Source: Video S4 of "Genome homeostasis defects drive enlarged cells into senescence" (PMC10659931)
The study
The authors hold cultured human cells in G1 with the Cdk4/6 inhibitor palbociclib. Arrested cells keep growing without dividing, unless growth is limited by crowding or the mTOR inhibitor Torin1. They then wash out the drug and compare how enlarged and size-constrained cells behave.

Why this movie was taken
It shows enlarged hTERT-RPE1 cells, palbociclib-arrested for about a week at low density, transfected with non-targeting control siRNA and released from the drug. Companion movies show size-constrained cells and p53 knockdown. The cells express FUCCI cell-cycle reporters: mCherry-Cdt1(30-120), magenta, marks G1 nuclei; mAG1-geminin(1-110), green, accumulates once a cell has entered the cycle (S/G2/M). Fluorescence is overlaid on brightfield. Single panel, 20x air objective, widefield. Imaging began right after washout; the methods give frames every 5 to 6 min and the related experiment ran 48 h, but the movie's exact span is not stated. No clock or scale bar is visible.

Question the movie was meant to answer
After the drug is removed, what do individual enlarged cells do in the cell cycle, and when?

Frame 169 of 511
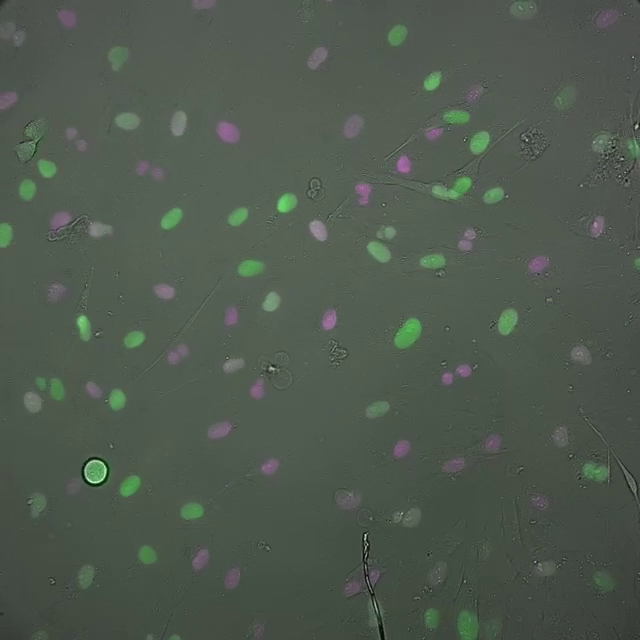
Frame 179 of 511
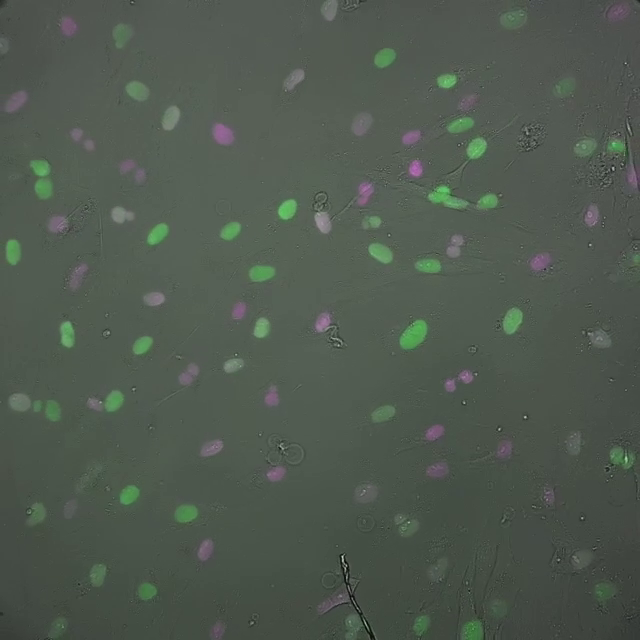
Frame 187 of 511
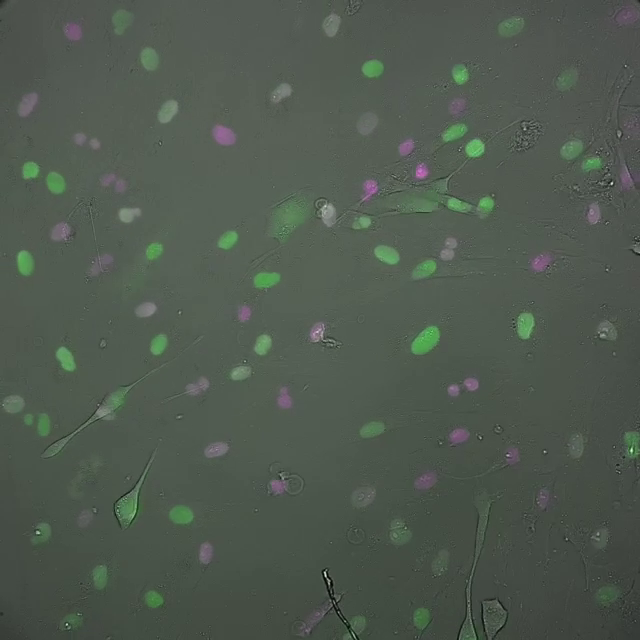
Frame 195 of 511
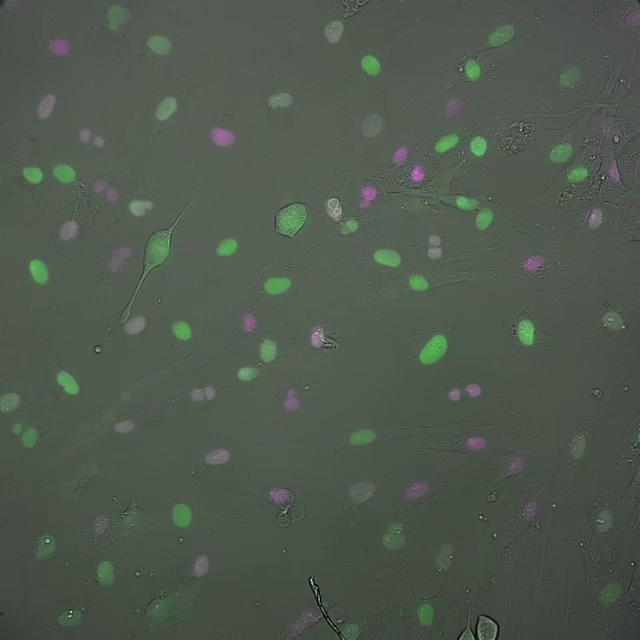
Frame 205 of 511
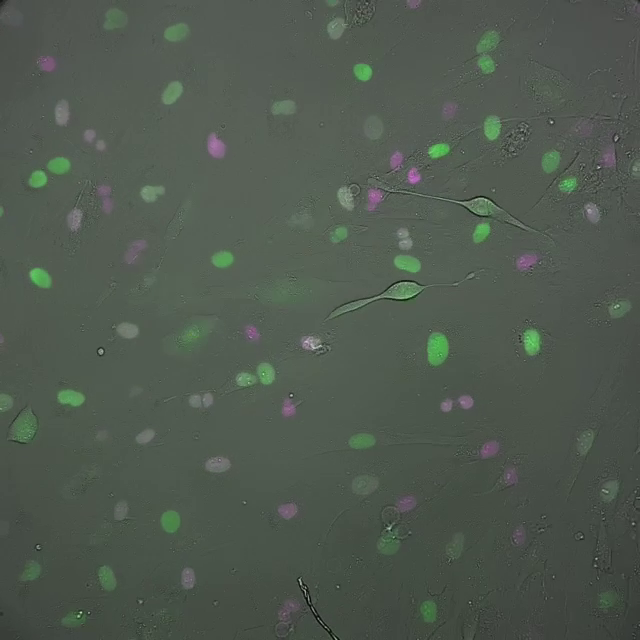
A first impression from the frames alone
The cells that become persistent smooth spheres are the ones that leave mitosis without a furrow, while poorly rounded cells usually cleave. The frames and notes show four cells that reach a smooth, geminin-retaining sphere (around frames 169, 239, 263 and 277). All four then respread within a few frames with no resolved furrow. Many cells that stay teardrop-, spindle- or polygon-shaped do cleave into two lobes. This is unexpected, because rounding normally helps spindle assembly and division. Inference: rounding may be slow in very spread cells, so full sphericity marks a long checkpoint delay that ends in slippage or failed cytokinesis. A less adherent sphere might instead fail to cleave for mechanical reasons. The link is imperfect: the first dividing cell and a lower-right cell rounded briefly and then cleaved, and some flat cells also lacked a furrow.

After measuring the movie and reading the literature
Undivided mitotic cells look rounder because they wait
The four ball-shaped cells really do flatten without visibly dividing, but across 44 mitoses in this movie it was time spent in mitosis, a link to failure the paper already plots, and not final roundness that separated undivided from dividing cells.

Limits first. Scoring was unblinded, the supplementary figure pages were not viewed, and without a DNA marker slippage, failed cytokinesis and the cause of the delay are untested.

The first reader saw four enlarged cells become smooth balls in mitosis and spread again without splitting, while angular cells split. All four events are real: they flatten 24, 16, 18 and 29 frames after nuclear envelope breakdown with no visible furrow. For the top one, death is not excluded. One detail was misread: the polygon at frame 292 is a neighbour that entered mitosis as the fourth sphere was collapsing, and it also fails.

To test the rule I detected mitoses by the moment geminin leaves the nucleus and read each frame by frame. Of 44 scored, the 12 without a furrow took 13-29 frames and the 32 that cleaved took 5-12; timing both groups to flattening still gives AUC 0.95. At 5-6 min per frame the split lies near 60-80 min. Final roundness did not separate outcomes: circularity AUC 0.54, axis ratio 0.64. The strictest test does favour the first reader, 2 of 2 persistent spheres failing (p=0.049), but 7 of the 9 failures it could assess were not spheres.

In the size-constrained movies 14 of 15 detected uncensored spheres cleaved, one after at least eleven spherical frames. Enlarged p53-depleted spheres were mixed. In a sample of 16 mitoses there, 3 of 3 clear no-furrow exits were long and 8 of 8 clear cleavages short, with 5 unclear. Exceptions exist: a few long mitoses in the companion movies did cleave, and one size-constrained sphere failed.

The simplest account, partly the first reader's own, is that very spread cells round slowly, so mainly cells held in mitosis become full spheres. Against it, duration did not predict roundness within the nine failures (rho=0.04), so I put it at about 70%.

The duration-outcome link is already in the paper: Figures 1K and 2F plot mitotic duration coloured by fate, and Figure 1L ties abnormal mitosis to larger nuclei. Shape is not measured in the parts I read. What is left is a weak hint that failing cells round more slowly at first: significant by circularity (p=0.013), not by axis ratio (p=0.11), and possibly just size.

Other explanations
1. Sphericity or low adhesion itself prevents cleavage (about 10%). For: 2 of 2 strict spheres fail, p=0.049. Against: 14 of 15 uncensored size-constrained spheres cleave; at least 6 failures were never spheres.
2. Size drives both slow rounding and failure, with duration only a readout (about 15%). For: larger footprint of failures 3 frames after NEB (1342 vs 922 px, p=0.011) and paper Fig 1L. Against: green nuclear area before NEB did not differ (655 vs 642 px, AUC 0.52), though that segmentation is crude; final area is also alike (619 vs 608 px).
3. The spheres divided between frames (<3%). Left and lower-left cells: exit viewed at every frame, no daughter pair follows.
4. Death. Possible for 1 of 4, the top sphere, granular at 263-264 with only a faint trace after. The other three respread.
5. Selection by eye: smooth spheres are the most conspicuous cells and long mitoses give more frames of them. Likely contributes.

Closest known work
Nearest and only paper opened: PMC10659931 (source). Same cells, same duration-fate association (Figs 1K, 2F). Left over: cell shape, which is not measured in the parts read.
Abstracts only, not opened: PMC8922273, release from long CDK4/6 inhibition gives replication stress and chromosome missegregation; no shape in the abstract. PMC4562906, extended mitotic arrest and slippage give multinucleate senescent cells; different trigger. PMC2834648, prolonged arrest then slippage in non-cancer cells after a microtubule disruptor. PMC3763371 and PMC9106588, Ect2 and focal-adhesion disassembly drive mitotic rounding; not enlarged cells.
Searches in checks showed no paper measuring rounding speed in drug-enlarged cells; they cover titles and abstracts only, so this is weak evidence of absence.

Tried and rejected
A dark-rim contour detector alone missed flat mitoses and picked up debris and the fibre; geminin dispersal was used instead. A first sphere detector gave no output and was rerun. Green-threshold outlines were rejected for cells 9, 11, 20, 35 and S4 (kept for duration); M2 was outlined incompletely but kept. Cells 6, 7, 18, 19 and M1 had ambiguous exits and were tested both ways. Against my reading: rho=0.04 between duration and roundness within failures; strict sphere test p=0.049; no difference in pre-NEB nuclear area, final area or final solidity. Not done: blinded scoring, every mitosis in the other movies, outcomes in the cycling movie, supplementary figure pages.

